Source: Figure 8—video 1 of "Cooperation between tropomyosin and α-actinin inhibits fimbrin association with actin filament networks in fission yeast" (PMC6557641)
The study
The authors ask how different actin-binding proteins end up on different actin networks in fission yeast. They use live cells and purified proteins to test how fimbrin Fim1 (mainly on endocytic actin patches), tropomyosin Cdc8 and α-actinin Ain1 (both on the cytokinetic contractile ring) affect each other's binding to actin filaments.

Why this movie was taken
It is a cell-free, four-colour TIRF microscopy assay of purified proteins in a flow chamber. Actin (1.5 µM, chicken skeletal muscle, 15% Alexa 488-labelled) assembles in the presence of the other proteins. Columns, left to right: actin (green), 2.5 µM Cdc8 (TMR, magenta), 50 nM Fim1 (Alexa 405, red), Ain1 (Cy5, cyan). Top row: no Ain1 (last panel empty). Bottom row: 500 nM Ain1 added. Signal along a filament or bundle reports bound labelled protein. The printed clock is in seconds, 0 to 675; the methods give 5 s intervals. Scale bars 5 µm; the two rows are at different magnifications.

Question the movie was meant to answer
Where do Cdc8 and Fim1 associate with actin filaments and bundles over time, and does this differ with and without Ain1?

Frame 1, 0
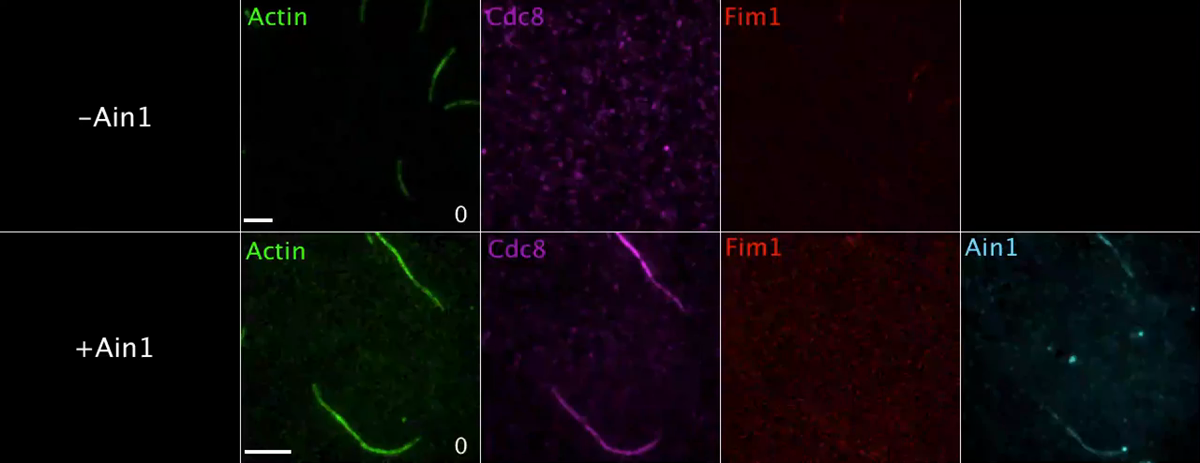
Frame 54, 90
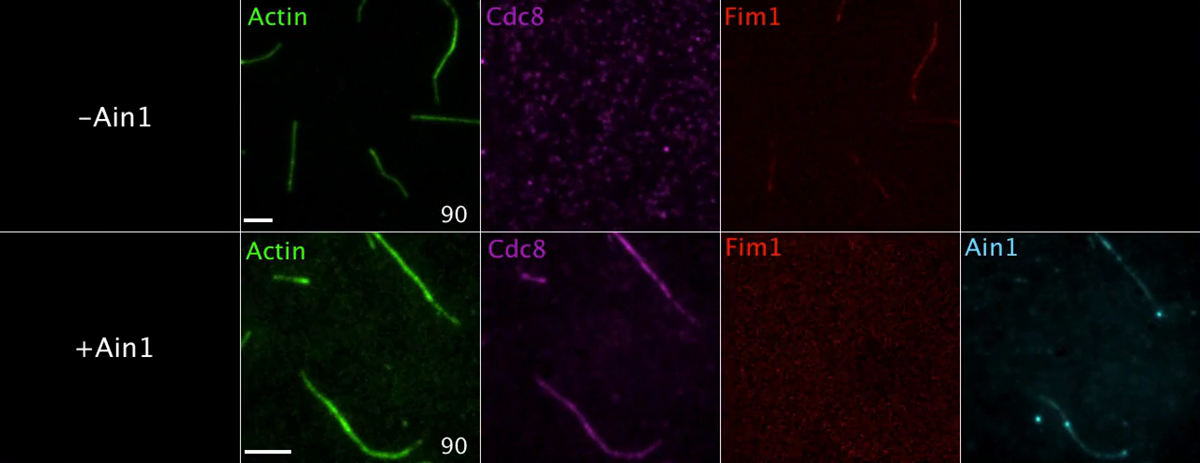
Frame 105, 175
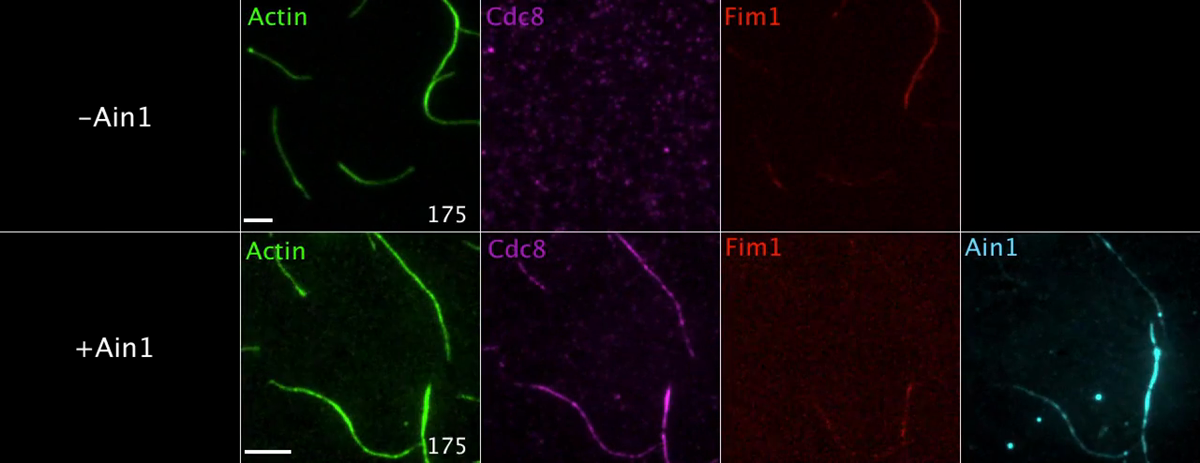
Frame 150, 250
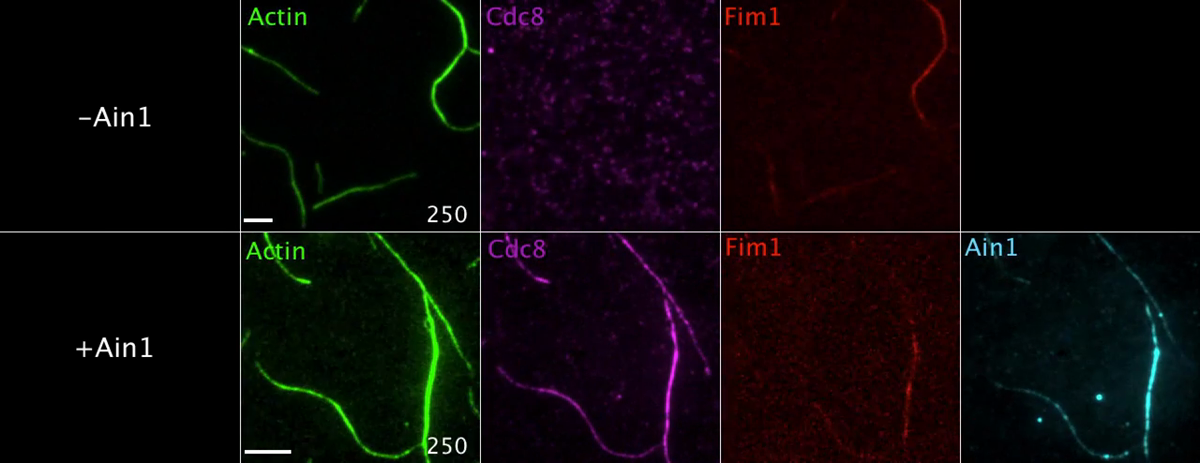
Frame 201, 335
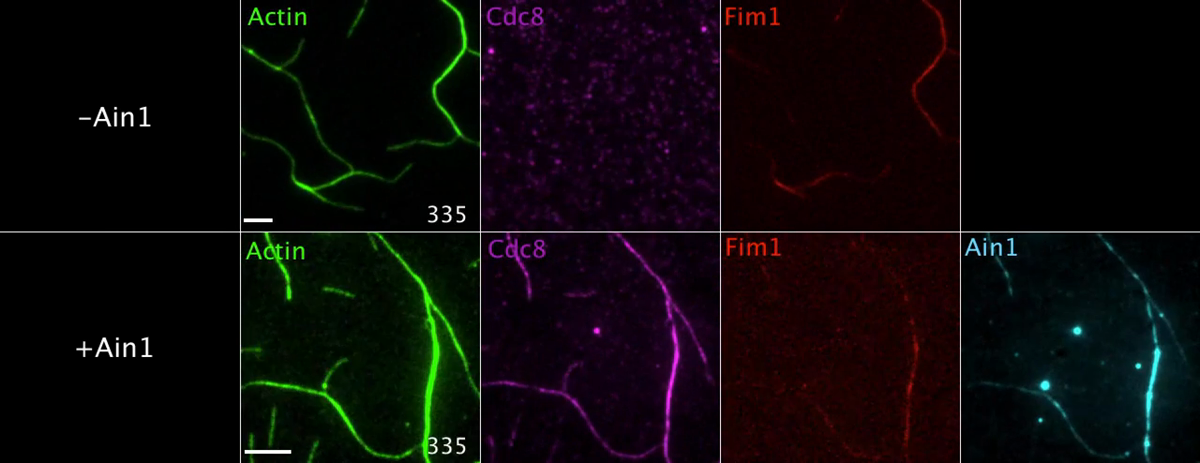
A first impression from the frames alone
Cdc8 coats actin only in the chamber with Ain1, and the sorting exists from the first frame. Seen: with Ain1, Cdc8 follows thin filaments and bundles nearly continuously and Fim1 is weak; without Ain1, Fim1 marks filaments and most strongly bundles while Cdc8 stays in puncta that do not trace actin. Established: Fim1 alone can compete Cdc8 off bundles, and tropomyosin loads cooperatively end to end. Inference: Ain1 and Cdc8 may together limit Fim1, so a second crosslinker could tip a cooperative competition toward ring-like composition. Displacement itself is never seen because the pattern predates the movie.

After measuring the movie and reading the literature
Tropomyosin coats actin beside α-actinin; already published
In one recorded field per condition, purified yeast tropomyosin strongly coats actin when α-actinin is present and only faintly when fimbrin acts without it, which is the source paper's own conclusion, although in this movie tropomyosin seems never to load rather than being pushed off.

What cannot be tested comes first: this movie has one field per condition, no Ain1 flow-in, no chamber lacking Cdc8 and none with labelled Cdc8 alone. It can show a difference between two chambers, not its cause.

The difference is real. With α-actinin Ain1, tropomyosin Cdc8 is far above a moved-mask null in 137 of 137 time points (37.6-65.5 display units) and on 34 of 34 actin segments sampled. Without Ain1 it is faint but not absent: above the null in 119 of 137 time points, at only 2.5-11.1 units, and on 16 of 33 segments. Fimbrin Fim1, in those same -Ain1 frames, is clear in 137 of 137 and rises steeply on bright bundles. So 'only with Ain1' should read 'strongly with Ain1, faintly without'. The first frame already excludes strong coating without Ain1 (3.3 against a null of -1.1±6.9), but could not reveal a weak signal. The rows differ in display background and magnification, so fold changes are uncalibrated.

It is also the paper's own result. The text cites this video for the same contrast and the same inference, Fig 8C,D plot it from two experiments, and Fig 7B supports it, more mildly, by pelleting. Fig 3B shows that Ain1 alone already lowers Fim1, so the lower Fim1 here does not by itself show that Cdc8 helps.

One part of the first reader's account is wrong. Displacement is not hidden because sorting came before the movie: most actin grows during it. On newly grown patches Cdc8 was detectable in 22 of 81 without Ain1 and 50 of 62 with it, and without Ain1 it shows no early peak followed by loss. Cdc8 appears never to load properly; the Fig 8A kymograph shows no clearly coated filament being stripped either.

That differs from the nearest other paper I opened, PMC5404920, where at five times more Fim1 Cdc8 first coats single filaments and then leaves as they bundle, and from Figure 5-video 1. A mundane reason is possible: coating depends so steeply on Cdc8 concentration that a slightly less active chamber would look bare, and fresh actin in the +Ain1 chamber carries Cdc8 while Ain1 is detectable in only 16 of 56 patches. That count also weakens the idea that Ain1 directly loads Cdc8. Stated matched batches and settings speak against the mundane reason.

I favour the published competition model (about 60%), with a reagent or display difference next (about 29%). Nothing biological is left as new; the remainder is a caveat on the word 'displaced' for this field.

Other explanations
1. Lower effective TMR-Cdc8 in the -Ain1 chamber (dye, active fraction, near-threshold concentration) or different acquisition/display: about 29% as main cause. For: Cdc8 coating jumps from about 40% of actin at 1.25 µM to 98% from 2 µM, so a modest shortfall leaves actin bare; fresh actin is bare despite little Fim1; with Ain1, fresh actin has Cdc8 in 50 of 62 patches but detectable Ain1 in only 16 of 56, as if Cdc8 there needs no local Ain1; Fig 5 shows Cy5-Cdc8 with Fim1 and TMR-Cdc8 with Ain1; display scaling differs. Against: matched batches and settings are stated; two experiments; unlabelled pelleting agrees in direction. Test (same-batch TMR-Cdc8 alone) not available.
2. Ain1 directly helps Cdc8 load, irrespective of Fim1: about 8% as main cause. For: fresh actin coated with Ain1 and nearly bare without. Against: Cdc8 alone coats actin; most fresh +Ain1 patches have Cdc8 without detectable Ain1. Test (no-Fim1 arm) not available.
3. Bleed-through into the Cdc8 channel as the whole effect: under 3%. Bright actin and Fim1 without Ain1 give almost no Cdc8 signal (assuming similar settings), and unlabelled Ain1 also gives Cdc8 coating in Fig 5-video 1.
4. Noise, focus, drift or bleaching: rejected; Fim1 and actin are sharp in the same frames and nulls are near zero.

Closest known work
PMC6557641 (source, opened): same movie, contrast and inference. Differs only in calling the -Ain1 state displacement from bundles.
PMC5404920 (Christensen 2017, opened in passages): nearest other paper. Same proteins without Ain1, 250 nM Fim1; single filaments are coated by Cdc8 first and stripped on bundling. Here Cdc8 was not seen to coat first.
PMC8478941 (search abstract only, not opened): α-actinin and fascin sort into domains; no tropomyosin.
Left as new: no biological result, only the caveat that this one field shows failure to load rather than displacement.

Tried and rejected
Results against my first reading: -Ain1 Cdc8 is not zero (119 of 137 time points; 16 of 33 segments above a 95% null, where about 2 are expected), so 'only' was narrowed to strong against faint. Detectable Ain1 on fresh +Ain1 actin was scarce (16 of 56), so the direct-loading idea was lowered. Fresh -Ain1 patches exceed chance slightly (22 of 81 against about 4), so some Cdc8 signal is there. Cdc8 was also found against age: no early peak followed by loss (3.7 fresh, 6.2 old). -Ain1 Cdc8 rises slightly with actin brightness (0.2-4.1 to 7-11), the reverse of stripping from bundles, although bleed-through would do this too.
Fim1-Ain1 mutual exclusion was not reproduced on the thick +Ain1 bundle (raw r +0.61, +0.30 after removing actin); saturation, compression and bleed-through are unresolved, so this does not refute Fig 8B.
Off-filament puncta without Ain1 are partly fixed (correlation 0.78 falling to 0.28 at about 150 s).
The reader's reason that displacement is unseen because sorting predates the movie is rejected: most actin grows during it.
'Thin' and 'fresh' actin were classed by brightness and age, not proved to be single filaments.

